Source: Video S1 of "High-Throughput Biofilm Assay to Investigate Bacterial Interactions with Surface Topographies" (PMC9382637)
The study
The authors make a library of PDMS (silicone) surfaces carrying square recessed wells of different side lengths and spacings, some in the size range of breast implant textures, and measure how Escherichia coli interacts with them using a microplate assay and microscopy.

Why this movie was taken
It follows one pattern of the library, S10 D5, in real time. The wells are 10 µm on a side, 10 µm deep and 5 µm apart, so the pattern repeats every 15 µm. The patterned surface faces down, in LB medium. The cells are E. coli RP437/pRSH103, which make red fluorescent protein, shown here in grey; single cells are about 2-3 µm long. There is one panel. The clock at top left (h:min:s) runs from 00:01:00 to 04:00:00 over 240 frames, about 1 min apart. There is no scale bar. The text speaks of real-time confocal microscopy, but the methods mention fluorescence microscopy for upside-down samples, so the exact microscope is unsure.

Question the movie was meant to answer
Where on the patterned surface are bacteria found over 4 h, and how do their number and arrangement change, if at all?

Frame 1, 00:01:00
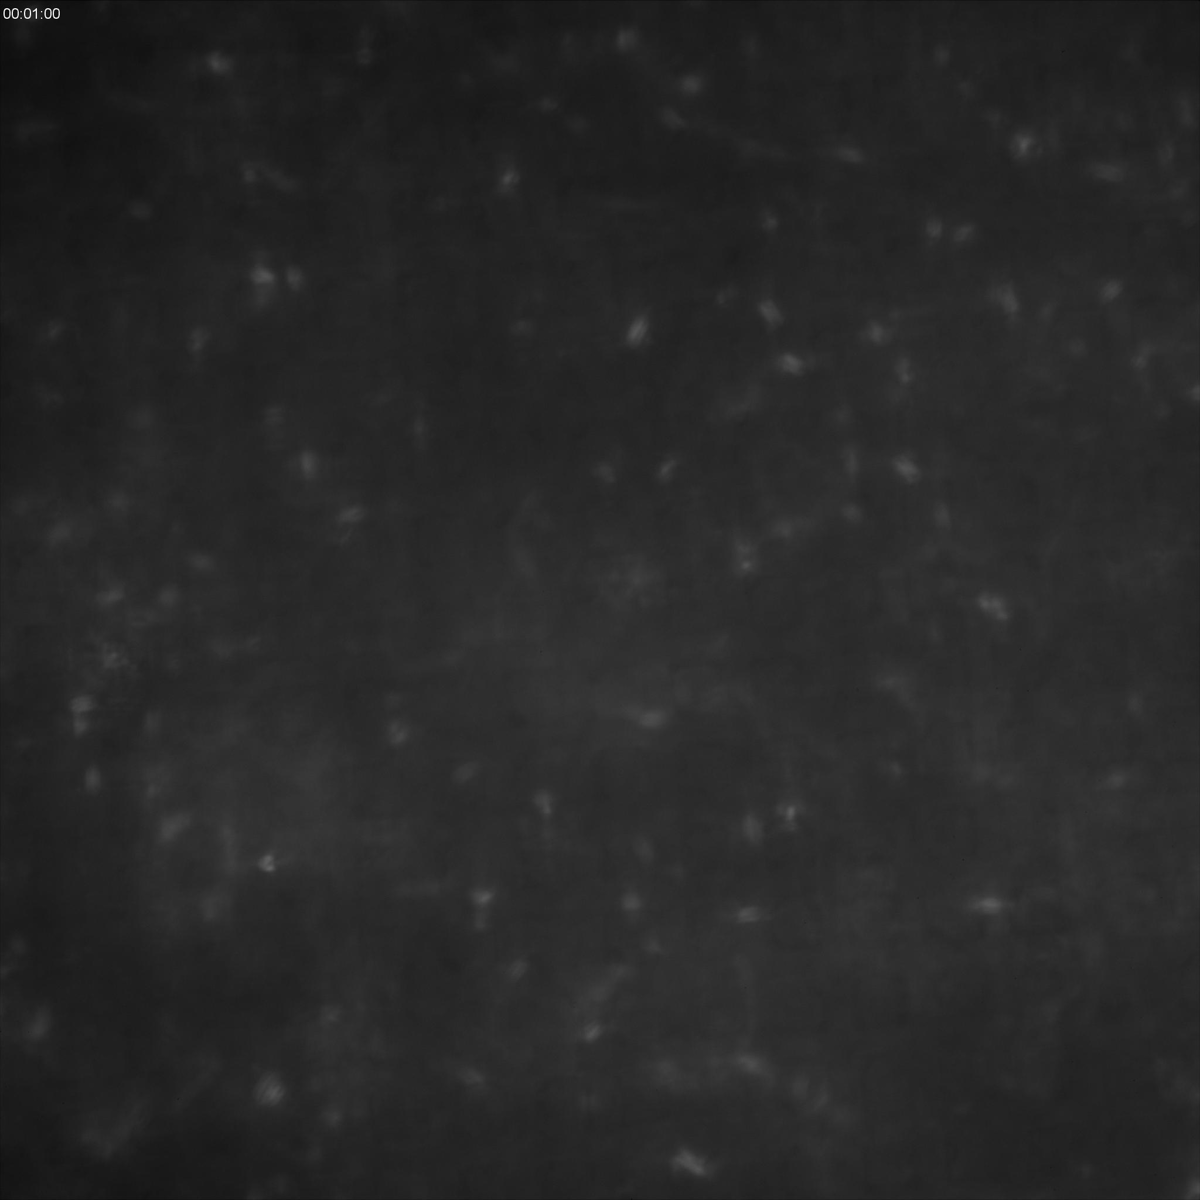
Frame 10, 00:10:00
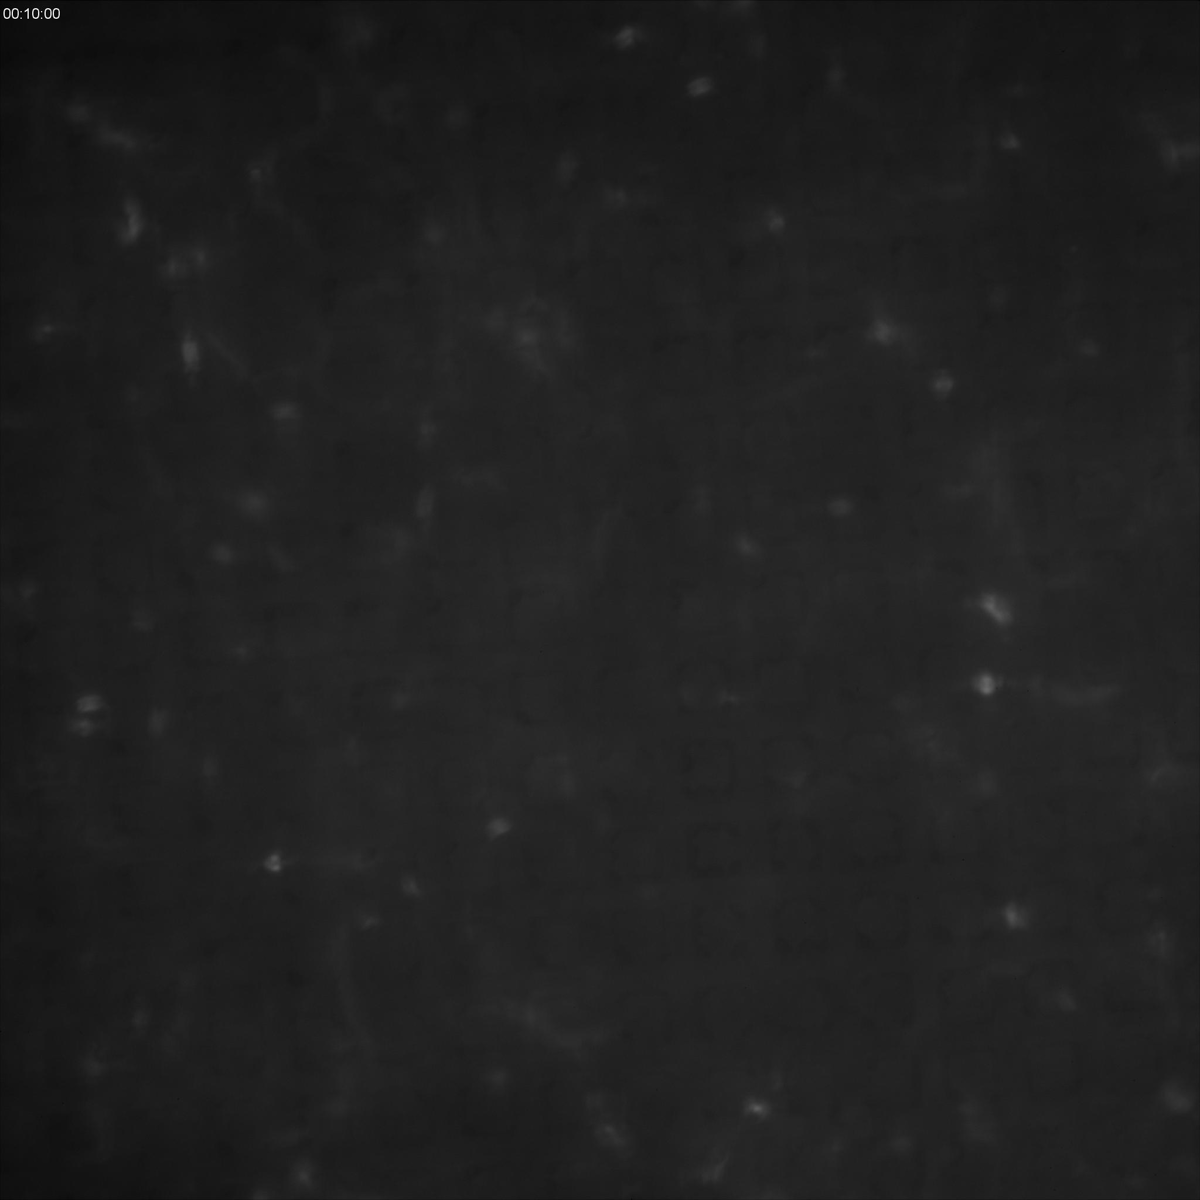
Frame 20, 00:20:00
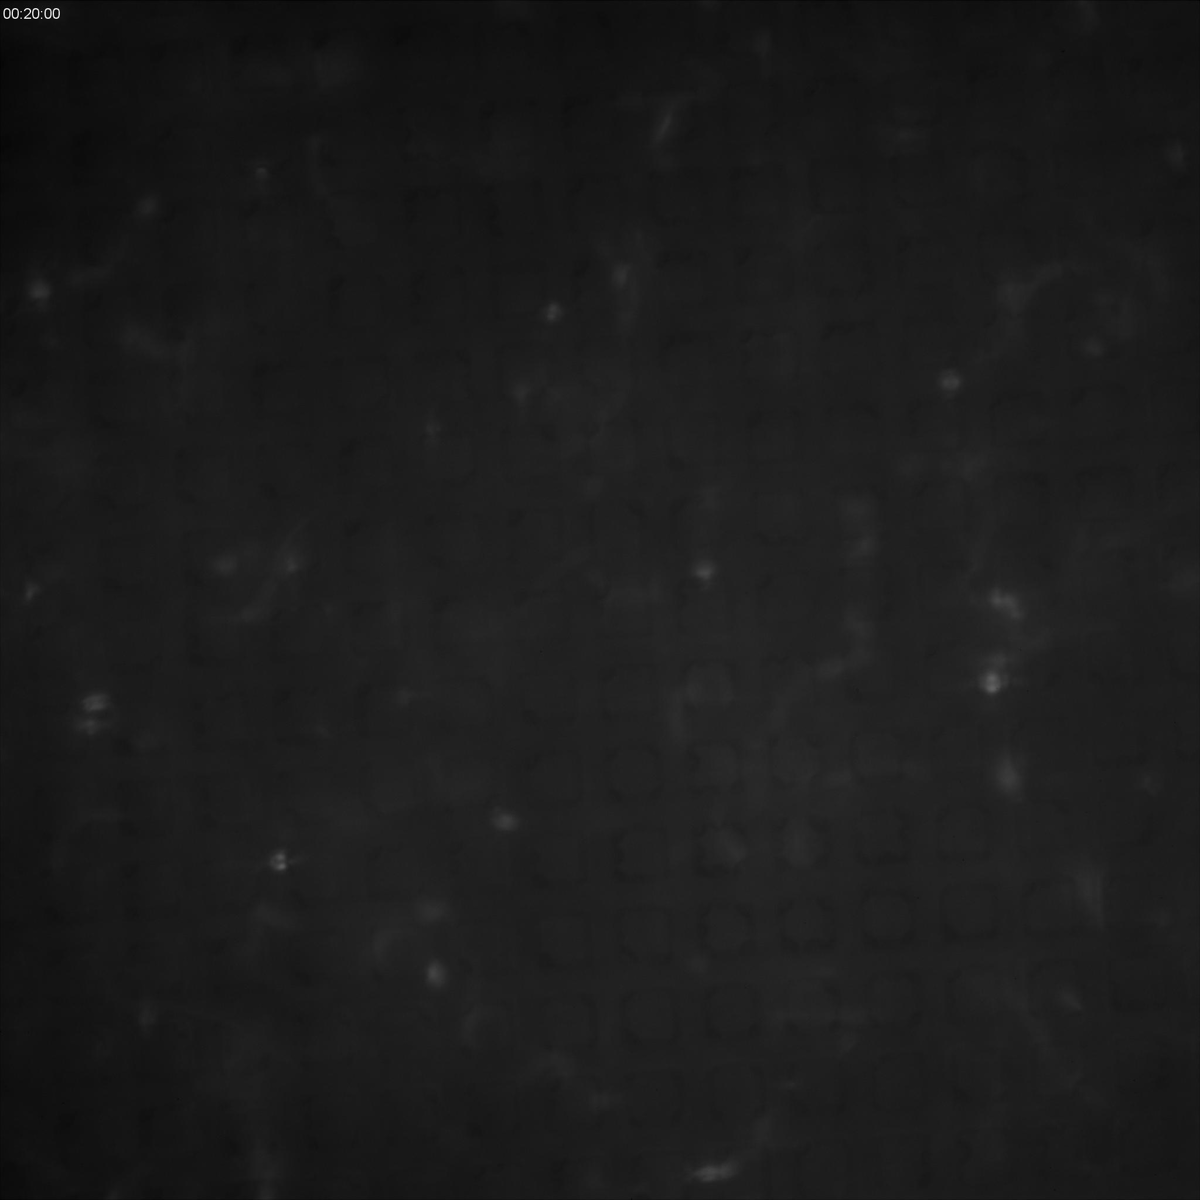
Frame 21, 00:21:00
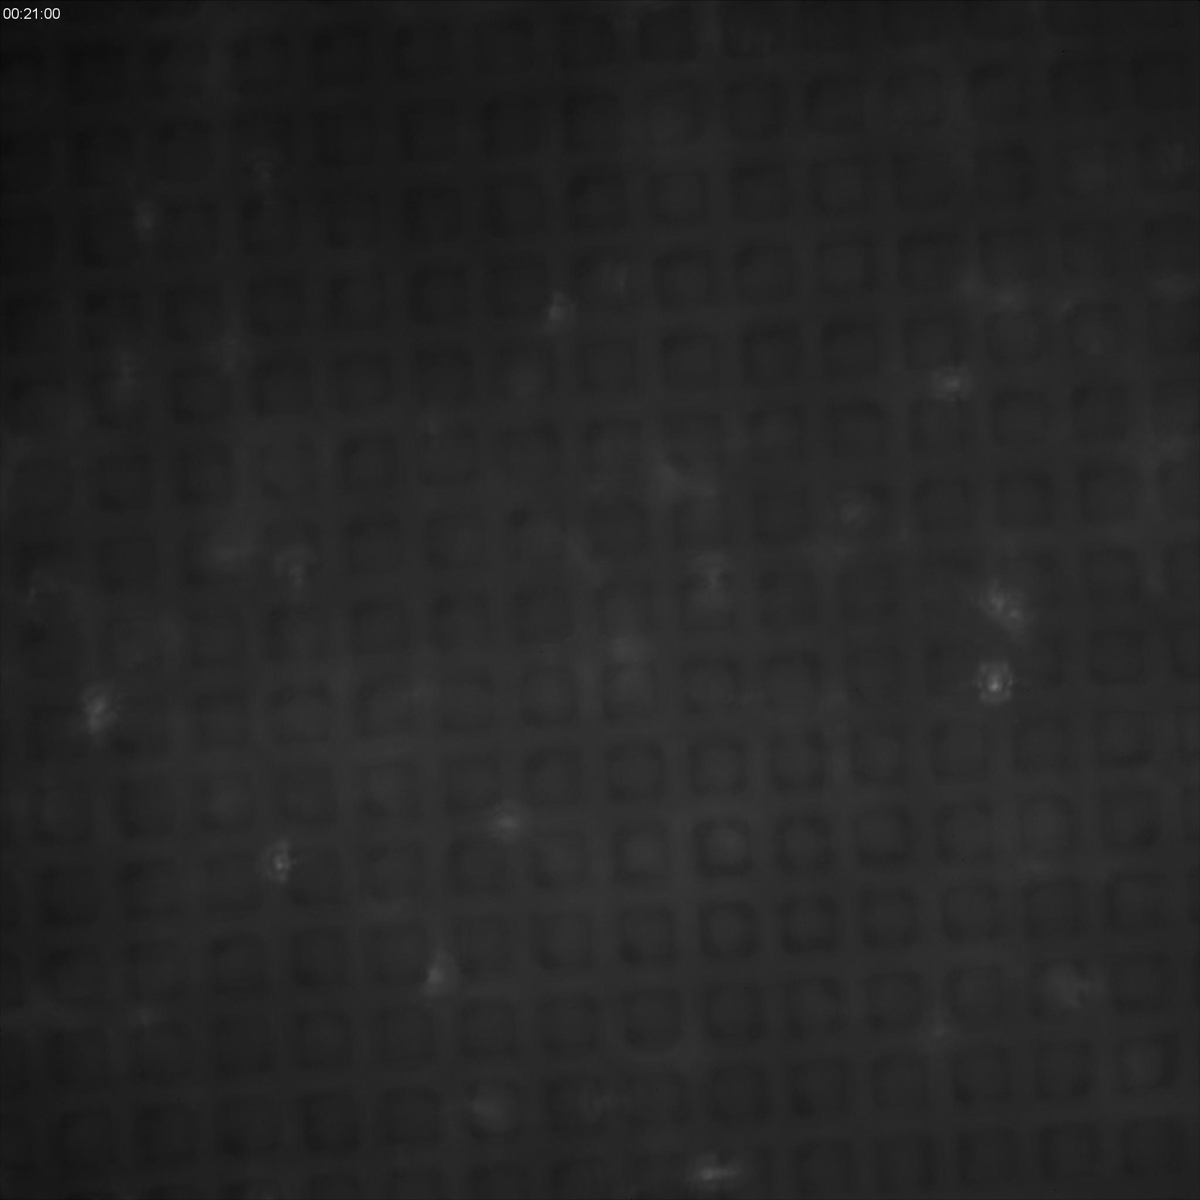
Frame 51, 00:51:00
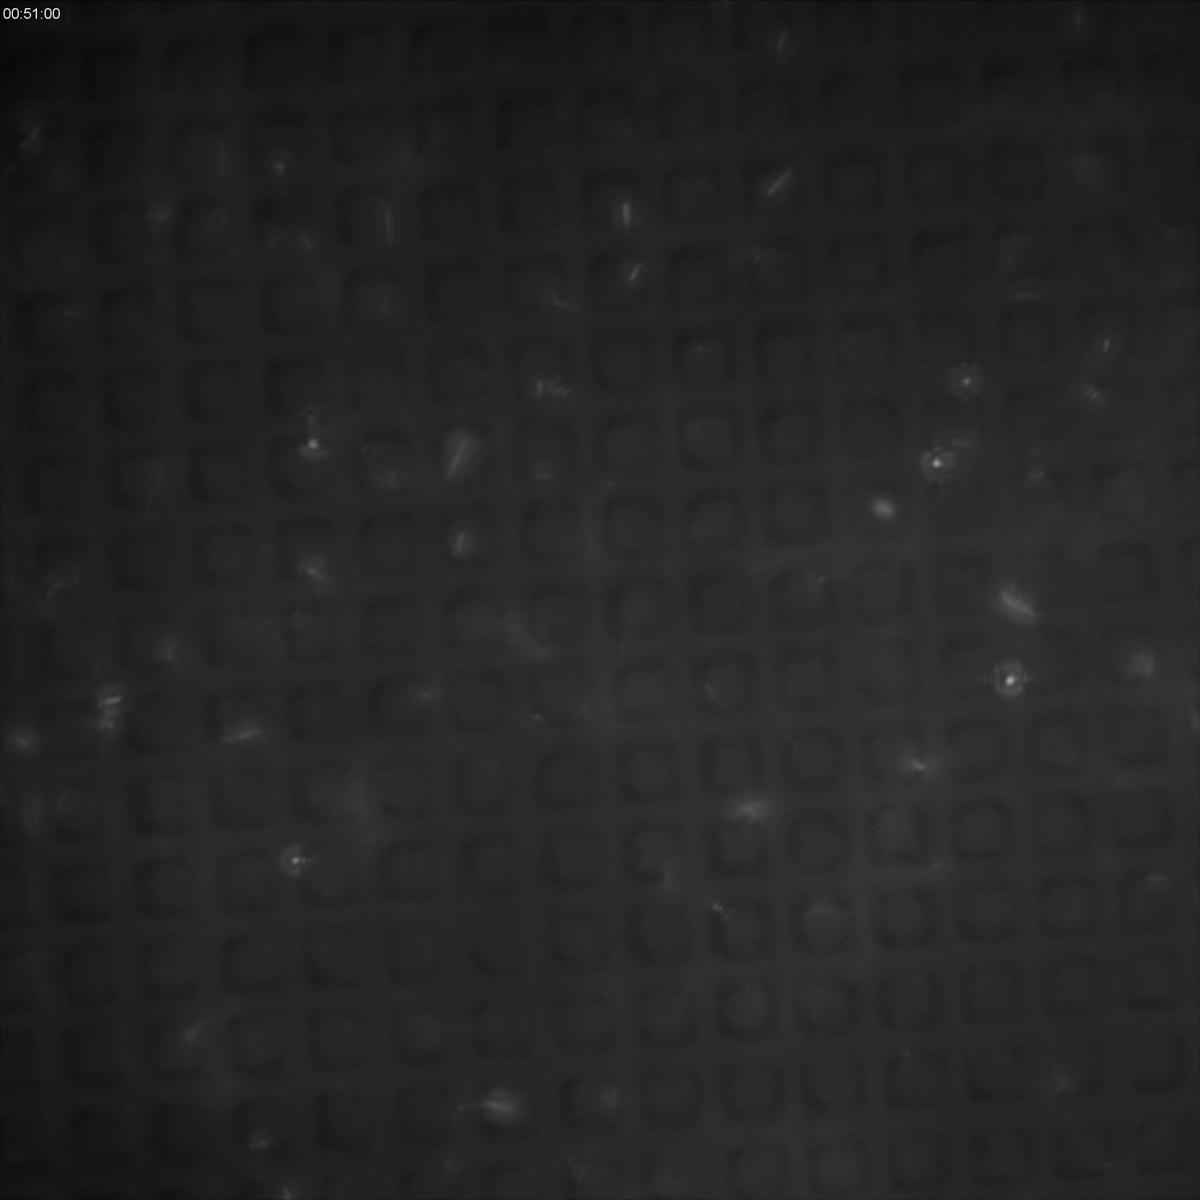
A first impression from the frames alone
Site of lasting retention shifts from ridges to wells. Seen: cells held for at least 8 min in the first 20 min were on ridges or rims. Of 26 lasting contacts begun between 61 and 80 min, 24 were over wells with focus nearly steady, and about 85% of sharp cells after 81 min lie within well outlines against 44% by area. Inference: the shift is partly real and may follow wetting, with shelter and wall contact helping retention afterwards. Ridge cells are blurred after 81 min, so the late preference is valid only for the focused depth.

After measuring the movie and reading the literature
Wells add bacteria later; ridges keep theirs
Bacteria first stuck mainly to the ridges between tiny wells and later also inside the wells, as many wells changed one by one as if losing trapped air, but much of the apparent move comes from the microscope being refocused into the wells.

The main limit first: the lasting contacts themselves are not tied in time to the change in each well (3 before, 6 after, p=0.5), and the later well preference is mostly a matter of focus. What remains is narrower than the reader's 'shift'.

In the first 20 minutes, bacteria that stayed at least 8 min were mostly on ridges or near rims: 4 of 27 were within well outlines, against 45% by area. Between 61 and 80 min, before the largest refocus, 36 of 55 new lasting contacts were in wells, or 38-45 with other reasonable outlines. The reader's 24 of 26 is too high. After 81 min, 88-94% were in wells, once the lattice was corrected; my first lattice gave a misleading 54-57%.

That last number carries little biology. Sharpness jumps at 80/81 with no sideways movement. Ridge objects lost half their sharp contrast, in-well objects nearly doubled theirs, and 14 of 18 ridge objects could still be followed as blur. With the plane inside the wells, ridge footprint is solid silicone. Ridge retention continued, mostly unseen. A smaller refocus at 40/41 separates the ridge-only period from the first in-well contacts.

The wells themselves change. Early wells have thick dark rims, scalloped corners and rounded openings, as trapped air would give; air itself is inferred. In frames 61-80, 71 of 126 central wells lost these in a step, against 3 and 4 in the two preceding 20-min blocks, with dark wells beside clear ones in one frame. Signal inside a well rose after its own step beyond the time trend with all three outlines tried: 23 of 67 wells had more, 9 less, 35 no change (p=0.02). But 26 of those 67 already had cell signal over them beforehand, and the rise did not significantly exceed that on neighbouring ridges. Wells changing earlier gathered more lasting contacts in 81-120 (p=0.007), not later, and wells without a step gathered as many. Wetting as a gate for entry is plausible, not shown; shelter and wall contact are untested.

The source describes edge attachment and increasing cells. Figure S4 shows well floors filling while ridge cells remain. It removed air by vacuum in the plate assay without saying so for this movie. That air pockets delay adhesion until liquid replaces them is already stated in PMC10058955. I judge this a single-movie case of a known kind. Z-stacks on vacuum-wetted and dry-started samples would settle it.

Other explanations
A. Focus alone (about 15%). For: steps at 40/41 and 80/81, with opposite contrast changes on ridges and in wells. The ridge-biased count comes from a different focus block than the well counts. Against: the in-well share is already 65-82% within 61-80; wells change at different minutes inside one block.
B. True loss of ridge attraction or cells moving from ridge to well (about 3%). For: few new ridge contacts after 81. Against: 14 of 18 ridge objects persist, blurred, across the jump.
C. Wells fill by swimming, wall trapping and division, with no air gate (about 12%). For: in-well contacts in 41-60; lasting contacts not tied to the well change; 26 of 67 wells show cell signal before it; Figure S4 shows gradual filling. Against: well-by-well step and its link to in-well signal.
D. The rim change is slow focus or tilt, not wetting. For: parallax of about 11 px is present; part of the rise on ridges could be visibility. Against: dark scalloped wells stand beside clear ones in one frame, and neighbours switch at different minutes.

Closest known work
Nearest opened: PMC10058955 (passages). E. coli on superhydrophobic PET; says air pockets impair contact and are replaced by liquid over time, potentially raising adhesion. Same idea; there the wetting change was not investigated. Left as new here: wells changing one at a time in a movie, with a modest rise of in-well cell signal.
PMC9382637 (source, opened): wells fill and edge attachment rises over 4 h; gives no wetting or ridge-to-well timing.
PMC11780736 (passages): real-time optical loss of trapped air in biofluids; no bacteria tracked in the passages read.
PMC4944170 (passages): E. coli on PDMS lines; cites cells preferring grooves; no wetting time course in the passages read.
PMC12508712 (not opened, abstract opening only): trapped air repels epithelial cells.
Hwang 2018 was seen only as a reference in PMC11780736; Friedlander 2013 was searched for and not found: leads only.

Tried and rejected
First lattice after 81 was 5-8 px off and gave a false 54-57% in-well share; replaced after inspecting mean-well images. Low-threshold detections in 41-80 may include pattern structure, so several thresholds were compared. Aligning starts of lasting contacts to the well change: no link. Well-minus-ridge control: not significant in any of nine settings. Rim score after 81: equal up and down noise, not used. Frames 21-40: too few detections.

